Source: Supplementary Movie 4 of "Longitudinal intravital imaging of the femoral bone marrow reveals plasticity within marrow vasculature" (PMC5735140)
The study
The authors built an implant with a small endoscopic lens, fixed to the mouse femur, to film the same deep bone marrow by multi-photon microscopy over months. They follow blood vessels and immune cells with it.

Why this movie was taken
It is a comparison from another bone, the calvarium (skull), imaged without the femoral implant, in a living CD19:tdRFP mouse under steady-state conditions. B-lineage cells express tdRFP (shown green); Qdots injected into the bloodstream label the vasculature (red). Both panels show the same field. The right panel adds computer-made cell surfaces and tracks: cyan for cells below 500 µm³ (taken as B cells); yellow objects are probably those above 500 µm³ (taken as plasma cells), but the available text does not confirm the yellow. 3D stacks were taken every 30 s; the printed clock runs from 0:00 to 36:30 (read as min:s). The length of the white scale bar is not given in the available text.

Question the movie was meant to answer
How do B-lineage cells of different sizes behave over time in the calvarial marrow?

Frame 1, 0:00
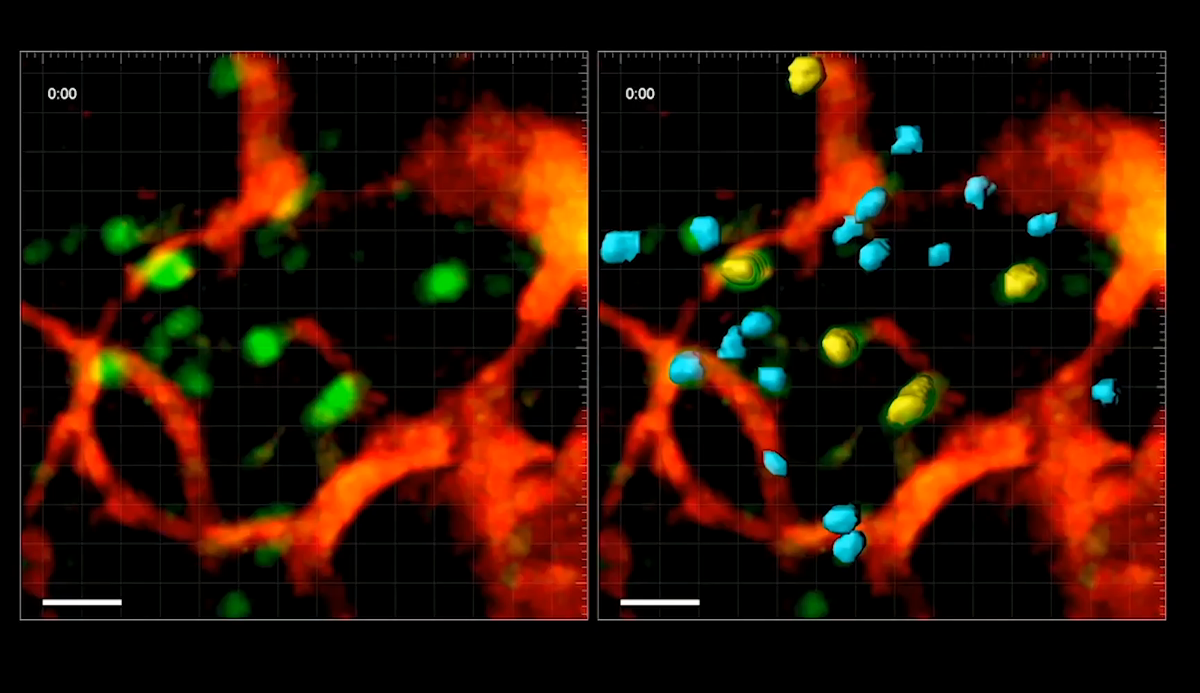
Skull marrow in a living mouse is supporting B-lineage cells between its blood vessels at steady state. Qdots mark the perfused lumen, outlining narrow, looping vessels that join much wider channels, probably sinusoids. The dark spaces between them are not empty: marrow there is normally packed with blood-forming and stromal cells, unlabelled here. B cells develop in this tissue; newly made immature ones leave through sinusoids (PMC2823786), and mature ones also recirculate. Plasma cells lodge in it and secrete antibody, relying on survival signals such as CXCL12 and APRIL from neighbouring cells. Plasma cells largely lose CD19, but in this fate-mapping reporter they keep tdRFP.

About seventeen small cells, taken as B cells, are scattered through the marrow and along vessel walls. Five larger objects, presumably plasma cells, are mostly brighter in tdRFP. In tibia marrow of the same reporter line, 96% of tdRFP cells above 500 µm³ carried a plasma-cell marker (PMC11466647). Several lie beside vessels, including two near a thin capillary; one of these is elongated and could be a stretched cell or two touching cells. Size is still only a proxy for identity, since brightness and contact can inflate a measured volume.

One time point cannot show movement. The film will test whether small cells roam while large ones stay put or shift slowly in their niches.

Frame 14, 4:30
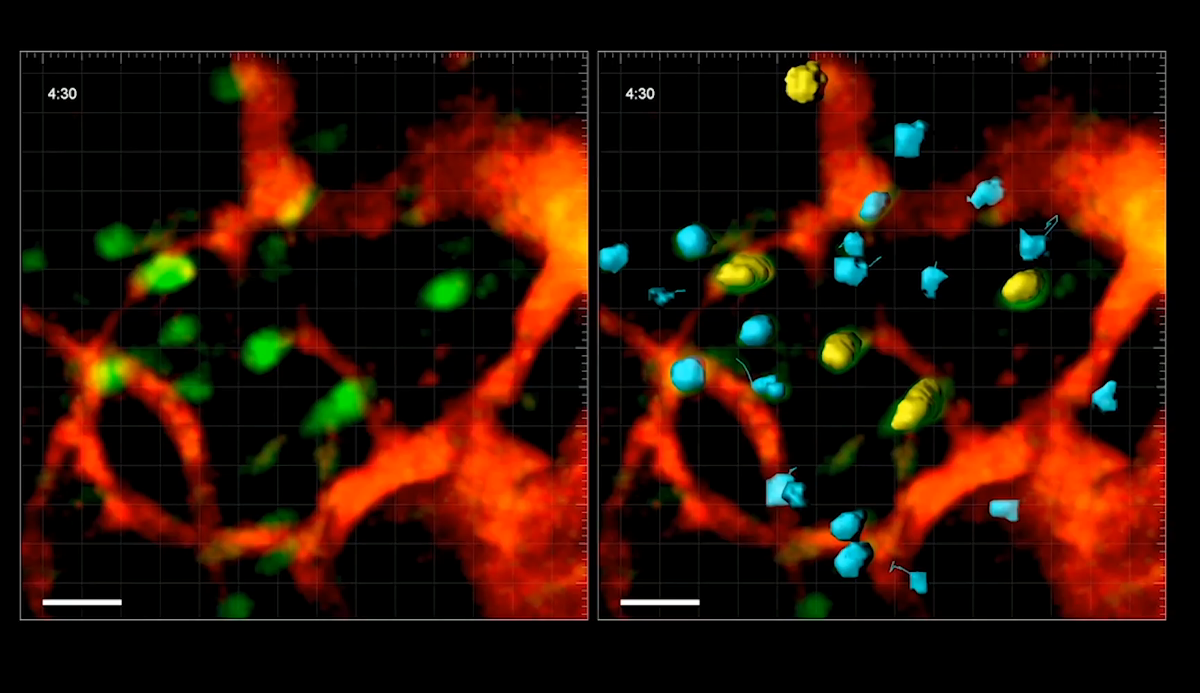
Over these minutes the marrow's small B-lineage cells begin to split into movers and stayers, while the five presumed plasma cells hold their places. In the group beside the looped vessel, one small cell crosses to a neighbour, mostly within the first two minutes, then stays against it so closely that the two are hard to separate. Another, near the wide vessel, shifts toward a large cell late in the interval. Such short runs with pauses suggest amoeboid crawling, driven by actin and perhaps guided by CXCL12, though neither is labelled.

Many other small cells barely move, including those at the vessel fork and the pair by the lower vessel, so small size does not by itself mean motile. Adhesion, for example VLA-4 binding stromal VCAM-1, could hold these cells and the large ones. The large cells' outlines flicker without net travel. Newly marked faint objects may be cells crossing the detection threshold, not arrivals from blood.

The right-hand vessel's Qdot column breaks at 3:30–4:00 and is whole again at 4:30. Its abrupt, flat ends suggest that it dipped out of the imaged volume, rather than closed and reopened.

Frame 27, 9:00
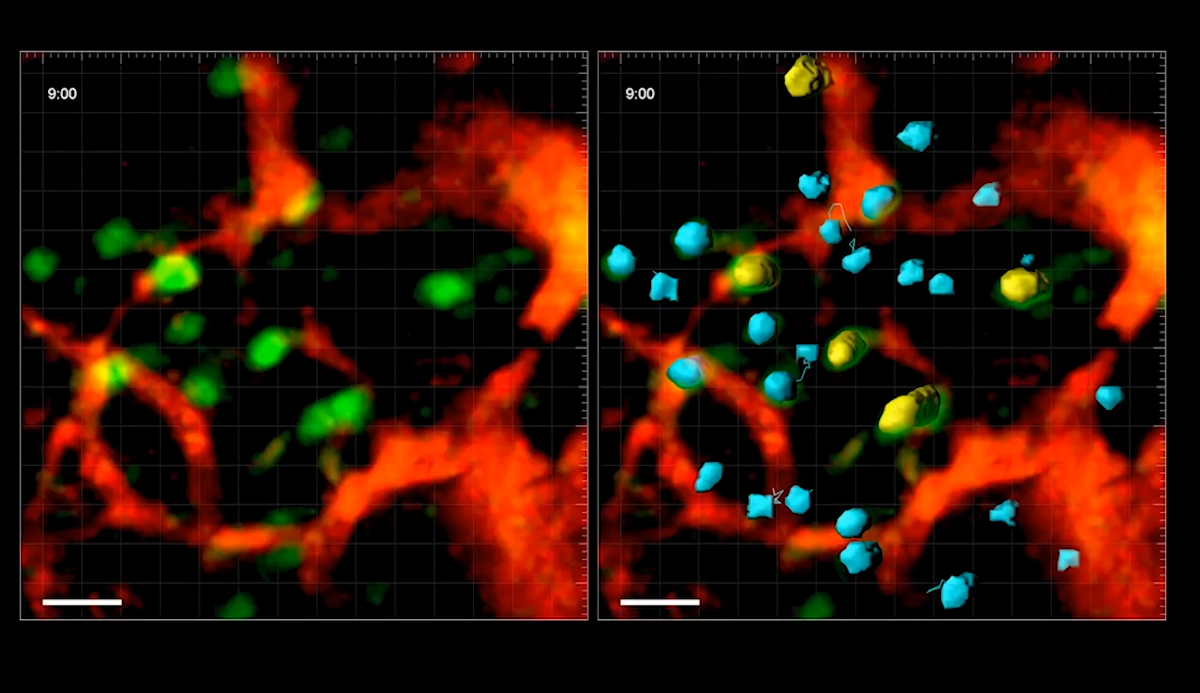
The small B-lineage cells keep making short moves and pauses, and their contacts now look temporary. Beside the looped vessel, the closely paired cells noted earlier become distinguishable by 7:00, and one edges toward the nearest large cell by 9:00. Near the upper vessel junction, a small cell separates from its partner and approaches the vessel wall by 7:00, then its track bends back, so it probably probes the perivascular area rather than exiting. Below the lower vessel, another cell advances in two short steps. Such stop-and-go movement fits weak, renewable adhesion during local scanning.

The five large objects stay in their niches. A small cell touches the right-hand one from 5:00; its surface then shrinks, perhaps through poor separation, but it remains alongside at 9:00. The elongated object still looks two-lobed, with one lobe brighter in tdRFP, which slightly favours two touching cells. Faint new pairs do not establish division.

The right-hand vessel is interrupted again from 5:00 and stays so at 9:00; its flat end again suggests it left the imaged volume, rather than closed.

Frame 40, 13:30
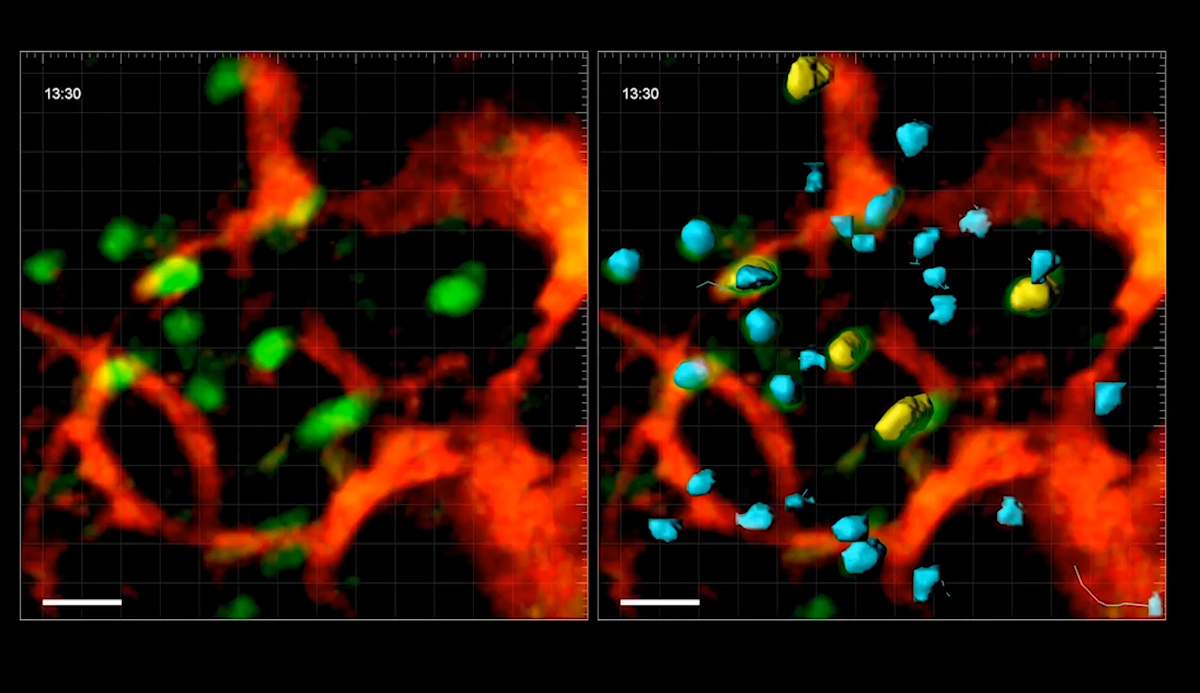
The marrow's small B-lineage cells now make their clearest directed runs, and one ends at a presumed plasma cell. Starting left of the capillary-side large cell, the runner reaches it by about 11:00, then slows against it. By 13:00 one small-cell surface replaces the large one, but the tdRFP body stays bright and in place, so the software probably merged or swapped the cells; the plasma cell did not shrink or leave. A dim neighbour likewise closes on the large cell near the right-hand vessel. These contacts could reflect a shared CXCL12-rich niche or chance crowding.

Another small cell travels steadily across the wide lower vessel. Free blood flow would sweep it away in seconds, so it is probably crawling along the wall or in marrow above or below it; this projection cannot establish entry.

The interrupted vessel reconnects by 13:30 as a thin branch appears, supporting a small depth shift, which could also explain newly detected cells. The elongated object now looks smoother, weakening the two-cell reading.

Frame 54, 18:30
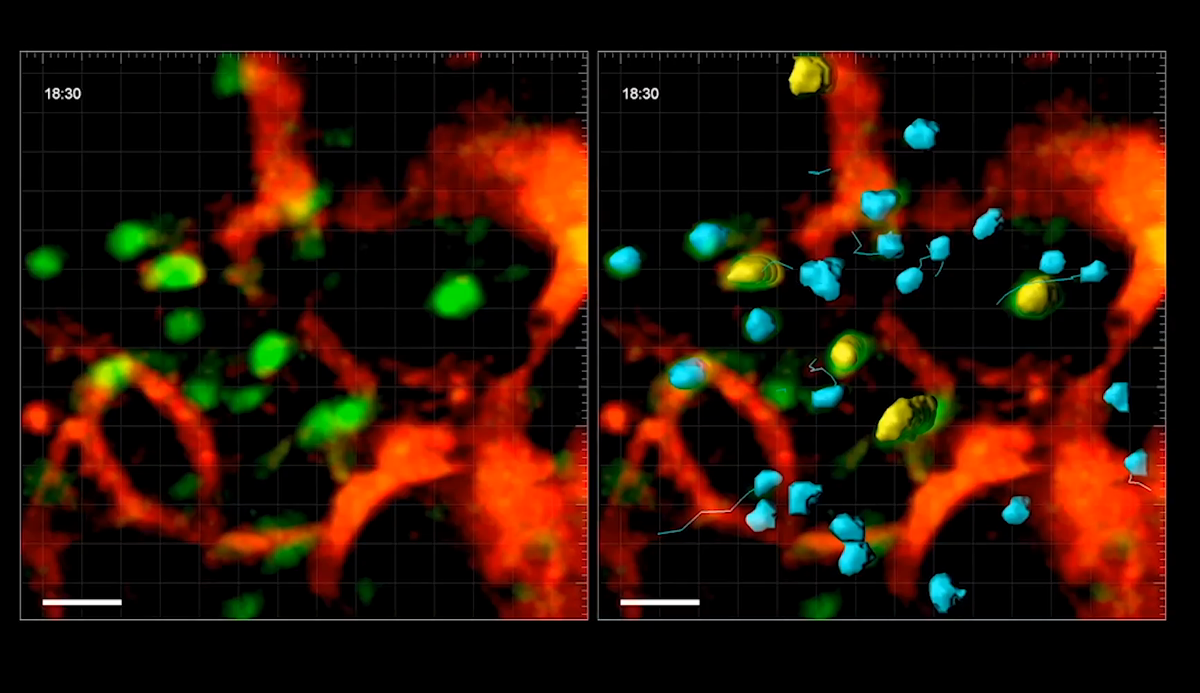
The small B-lineage cells now show that touching a presumed plasma cell need not hold them there. One crosses the open marrow to the right-hand large cell by 15:30, at about one cell width per minute, rests against it until about 16:00, then passes over or around it and heads toward the wide vessel by 18:30. A dim neighbour stays beside the same large cell throughout, so contact can be brief or long. Another small cell meets the central large cell around 17:00 and is moving away by 18:30. Four large objects stay put; the elongated one has edged about half a small-cell width from the capillary tip. The movers' integrins probably release quickly, while plasma cells are perhaps held by stronger stromal binding.

Near the looped vessel, a nearly still cell bursts forward after 16:00 and reaches a cluster across the vessel's outline by 18:00, crossing above or below it rather than clearly through its wall.

The capillary-side large surface reappears from 14:00, supporting the earlier software-swap reading. A small cell lies on its far side by 16:30; it could be the earlier runner, but the swap makes that link uncertain. The capillary itself looks broken by 18:30, perhaps from another depth shift; the larger small-cell surface beside it may be merged objects.

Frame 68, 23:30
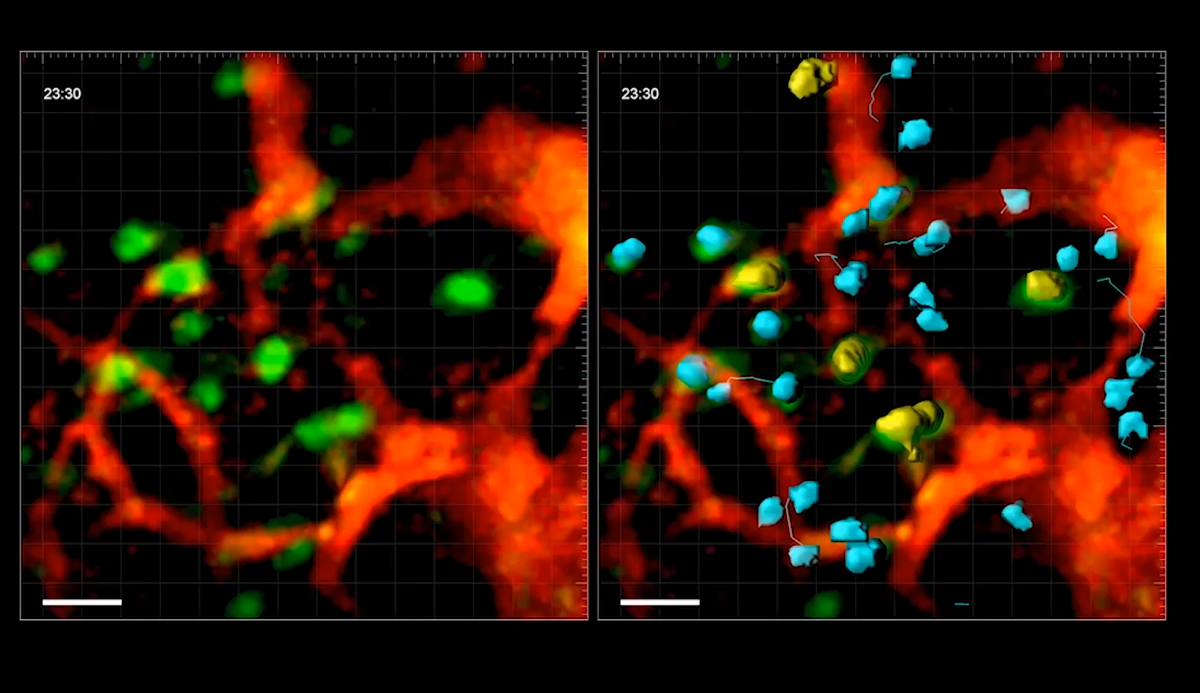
The small B-lineage cells now use vessel edges as routes. The cell that left the right-hand large cell pauses in open marrow until about 20:30, reaches the wide vessel, then runs along its edge at about one and a half cell widths per minute and by 23:00 is close to two other small cells. One of those had itself crept along the same vessel system from below. Blood flow would sweep them off far faster, so they are crawling, perhaps on perivascular stroma, though crawling on the inner wall is possible.

Four presumed plasma cells keep their places, while the elongated one slides slowly away from the capillary tip and turns toward level, so niche residence may still allow slow shifts.

The cell leaving the central large cell meets a nearly still neighbour by about 19:00. From 21:00 a small cell emerges on the far side and nears the fork-side cell by 23:30. Either partner could be the mover, and division is unlikely because two bodies were visible beforehand. In the lower cluster, one cell dashes to the vessel at 20:30–21:30, then stalls.

The capillary rejoins by about 22:00, so its break was probably not closure, and a patchy Qdot strand appears near the upper junction from about 19:00. A slow depth shift would explain both, although leaked Qdots are possible for the strand.

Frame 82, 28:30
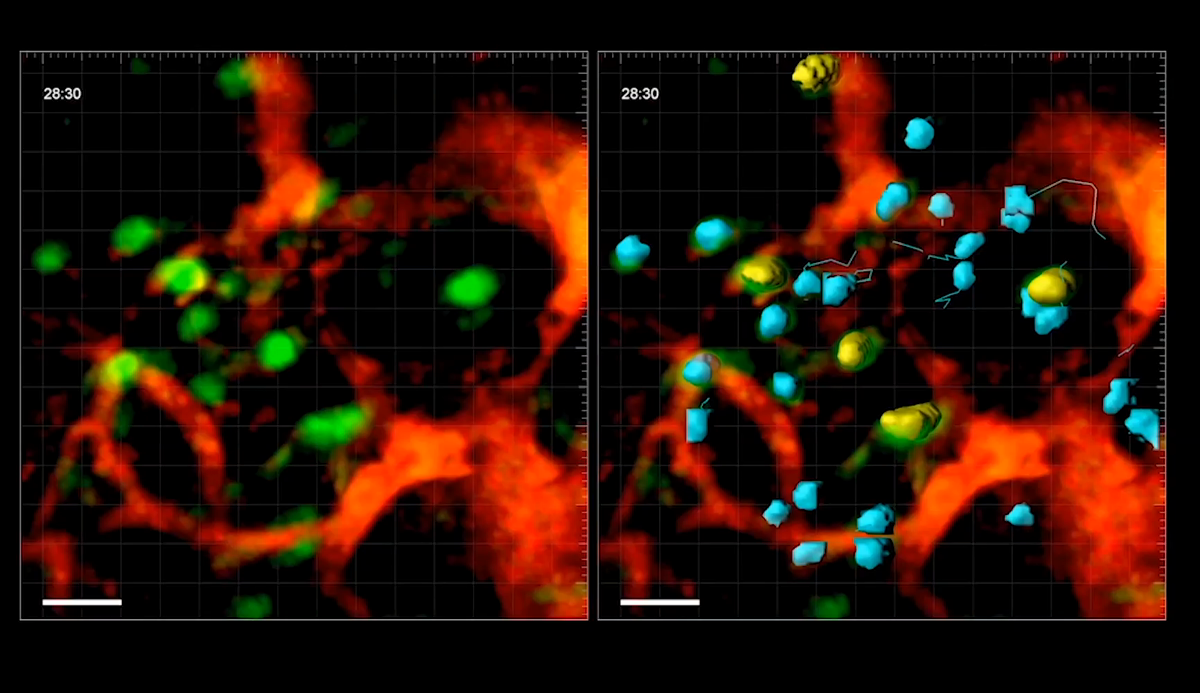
The small B-lineage cells keep scanning the marrow around anchored neighbours, and one now crawls around a presumed plasma cell. The small cell beside the right-hand large cell is in contact by about 25:00, moves across its outline from 26:30 and reaches its far side by 28:30, while the large cell stays put. Such sliding contact suggests weak adhesion; whether signals pass between them is unknown. The second small surface there could be another cell or a software split, so it does not establish division. The elongated large object continues its slow slide and lies nearly level by 28:30.

A small cell starting beside the wide vessel creeps until 26:30, then runs across the upper branch's outline to a nearly still cell by 28:30. This again looks like crawling rather than carriage by blood. Another leaves the upper fork and approaches the capillary-side large cell, arriving nearby by 26:30, then slows. Central cells jostle and partly backtrack, fitting local search.

The cell that had run along the right vessel's edge overlaps the vessel's outline at 25:00–26:30, then disappears from tracking and from tdRFP by 27:00. Entry into blood would look like this, but a depth change or lost detection could explain it as well.

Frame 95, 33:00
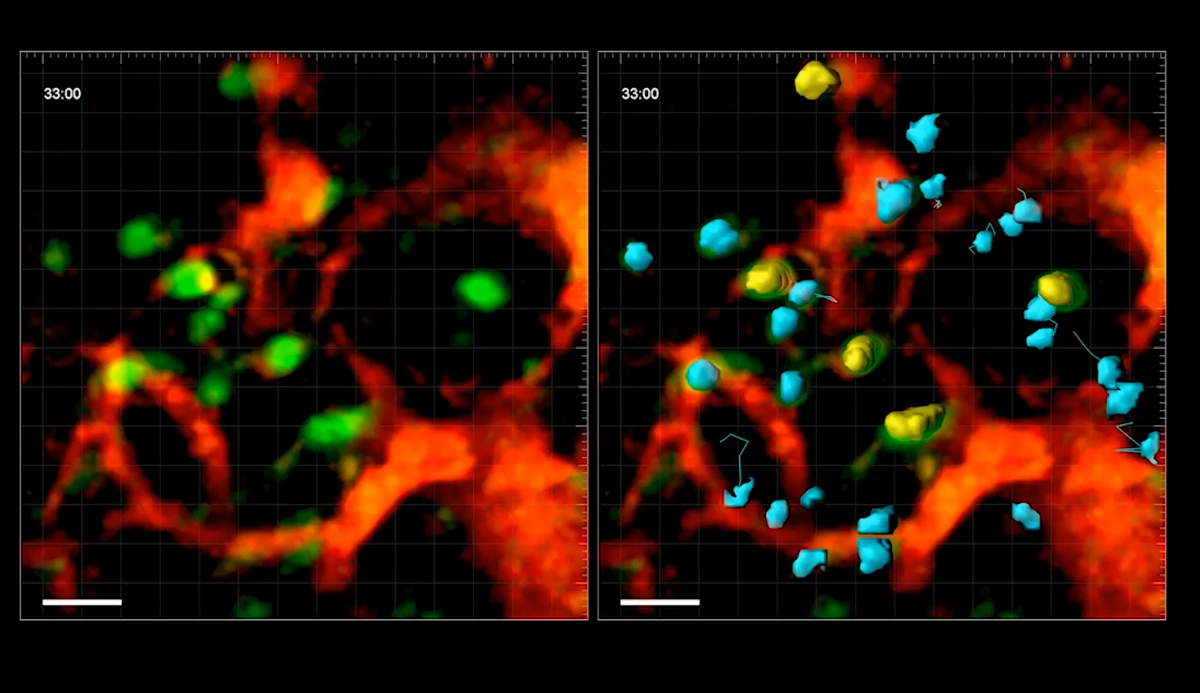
The small B-lineage cells keep switching between lingering and running, and one now leaves the right-hand presumed plasma cell while others stay. It separates from the group there around 31:00, runs across open marrow and reaches the right vessel's edge, beside another small cell, by 33:00. Since small surfaces also remain at the large cell, at least two real cells were probably there, weakening the software-split reading. Contact is thus brief for some and longer for others, perhaps because integrin grip varies.

Inside the looped vessel, another small cell comes off one limb by 30:00, pauses, then crosses the enclosed marrow to the lower limb by 33:00. A central small cell joins two others along the wide vessel by 31:00, and the three stay close, fitting a shared perivascular stop.

Four large cells keep their places, their slight common shift being tissue drift. The elongated one does not follow that drift: relative to nearby vessels it now lies just over one small-cell width from where it began. The upper vessel thins from 31:00 and is nearly parted by 33:00, probably another depth shift, although a brief loss of perfusion cannot be excluded.

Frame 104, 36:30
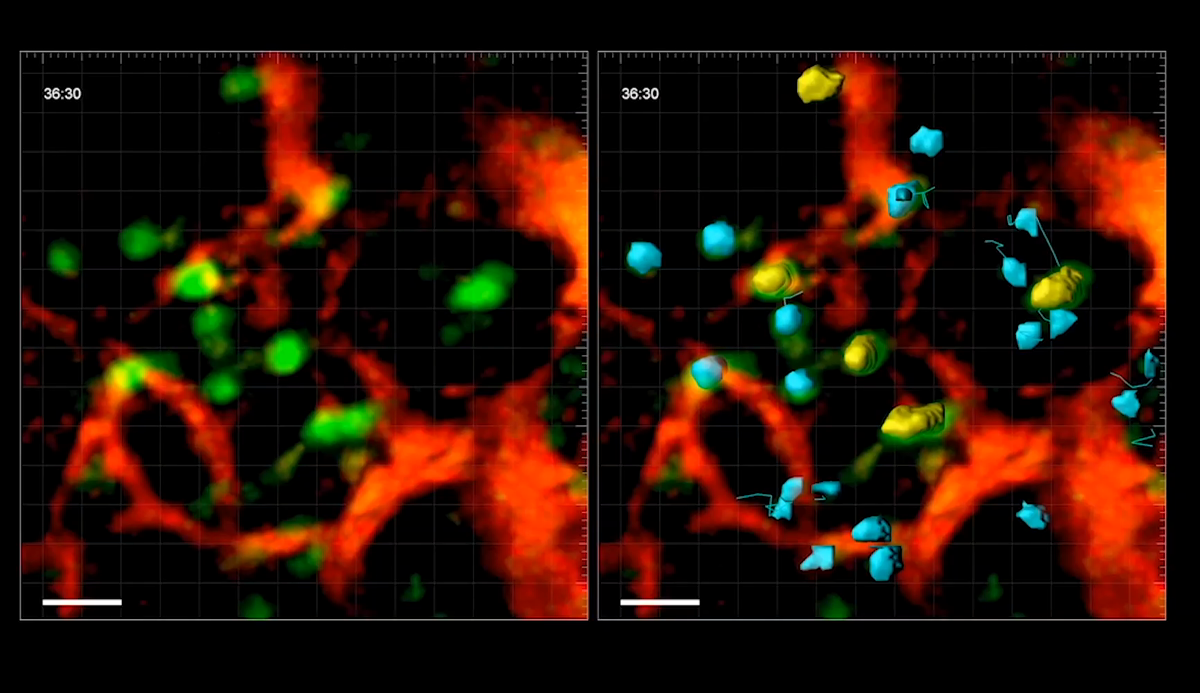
The small B-lineage cells are still searching as the film ends, and one makes a last run to the right-hand presumed plasma cell. It leaves the trio near the wide vessel around 34:00, moves fastest after 34:30 and touches the large cell by 35:30. By 36:00 the runner's surface vanishes and the large one lengthens; the tdRFP body lengthens too, so two touching cells were probably merged by the software rather than one plasma cell growing. Two small cells linger on its other side.

The runner inside the looped vessel joins a neighbour at the lower limb by 34:00, and they edge together toward a third. At the right vessel, small cells shift to the edge of the imaged volume, so loss from view there does not show entry into blood.

The upper vessel, fully parted at 34:00, is continuous again by 36:30 as a branch near the loop sharpens, favouring the depth-shift reading.

Over 36 minutes, four large cells kept their niches and the elongated one slid only about one small-cell width, while small cells ranged from still to roaming over several widths. This fits firmer retention of plasma cells, though adhesion itself was not measured.

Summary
Calvarial marrow houses B-lineage cells between perfused vessels, and at steady state it lets some roam while others stay. From 0:00 to 36:30, four of five large tdRFP cells, presumed plasma cells, kept their places apart from a slight drift shared with the vessels. The fifth, elongated one slid about one small-cell width and turned. Plasma cells are known to depend on local survival niches, so firm retention is plausible. Small cells alternated pauses with runs of about one to one and a half cell widths per minute, probably by amoeboid crawling. One ran to the capillary-side large cell by about 11:00. Others touched and left large cells at 15:30–18:30, followed the wide vessel's edge by 23:00, slid around the right-hand large cell at 25:00–28:30, and made a last run to it by 35:30. Many small cells, including the one at the vessel fork, barely moved. No division or passage into blood was demonstrated, although the vessel-edge runner was lost from view at 27:00. Vessel gaps that later reconnected (from 3:30 onward) probably reflect depth shifts, and cell-surface changes at contacts probably reflect software merging.

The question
Partly answered. Large cells were sessile or nearly so: four hold their positions relative to nearby vessels at 0:00, 9:00, 18:30, 28:30 and 36:30, and the elongated one shifts by about one small-cell width. Small cells varied: tracks at 18:30, 28:30 and 36:30 show runs, turns and brief contacts, while the fork cell and the lower-vessel pair stay nearly still throughout. Thus roaming was seen only among small cells, but small size did not predict roaming. Stillness need not hold for all plasma cells: in tibia marrow of this reporter, about 38% of large cells were slowly migratory (PMC11466647), and in another mouse system long-lived plasma cells were the sessile ones (PMC11186632). Limits are the few large cells, one field, one short recording, volume as a proxy for identity, surfaces that merge or swap, and possible depth shifts. Without the bar length, speeds can be given only in cell widths, and adhesion is not measured.

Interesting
First, the six brightest small cells in tdRFP, such as those at the fork and left of the capillary, all stay within about a cell width, and no roamer is as bright. They could be plasma cells or plasmablasts below the size cutoff. Yet nine other still cells are as dim as the roamers, so brightness does not separate the groups overall. Confidence is low to moderate, because depth and motion blur also dim cells. Test by relating speed to depth-corrected intensity, with a Blimp1 reporter marking plasma cells.

Second, small cells repeatedly visit the right-hand large cell (5:00, 15:30, 25:00–28:30, 35:30), and at least one neighbour lingers there for many minutes. This could mark a shared CXCL12-rich niche. The visits are clear, attraction is not: a small cell was nearby at 54% of time points, but a quarter of random vessel-free points reached 50%, so crowding may suffice. Image a CXCL12 reporter with and without CXCR4 blockade.

Third, the elongated large object turns from oblique at 0:00 to nearly level by 28:30 while sliding away from the capillary tip. It could be one cell reshaping or creeping, or two touching cells shifting. Confidence in the turn is high and in the slide moderate, because a depth shift could mimic part of it; confidence in the cause is low. Multicolour lineage labelling or a nuclear marker at higher resolution would separate these.

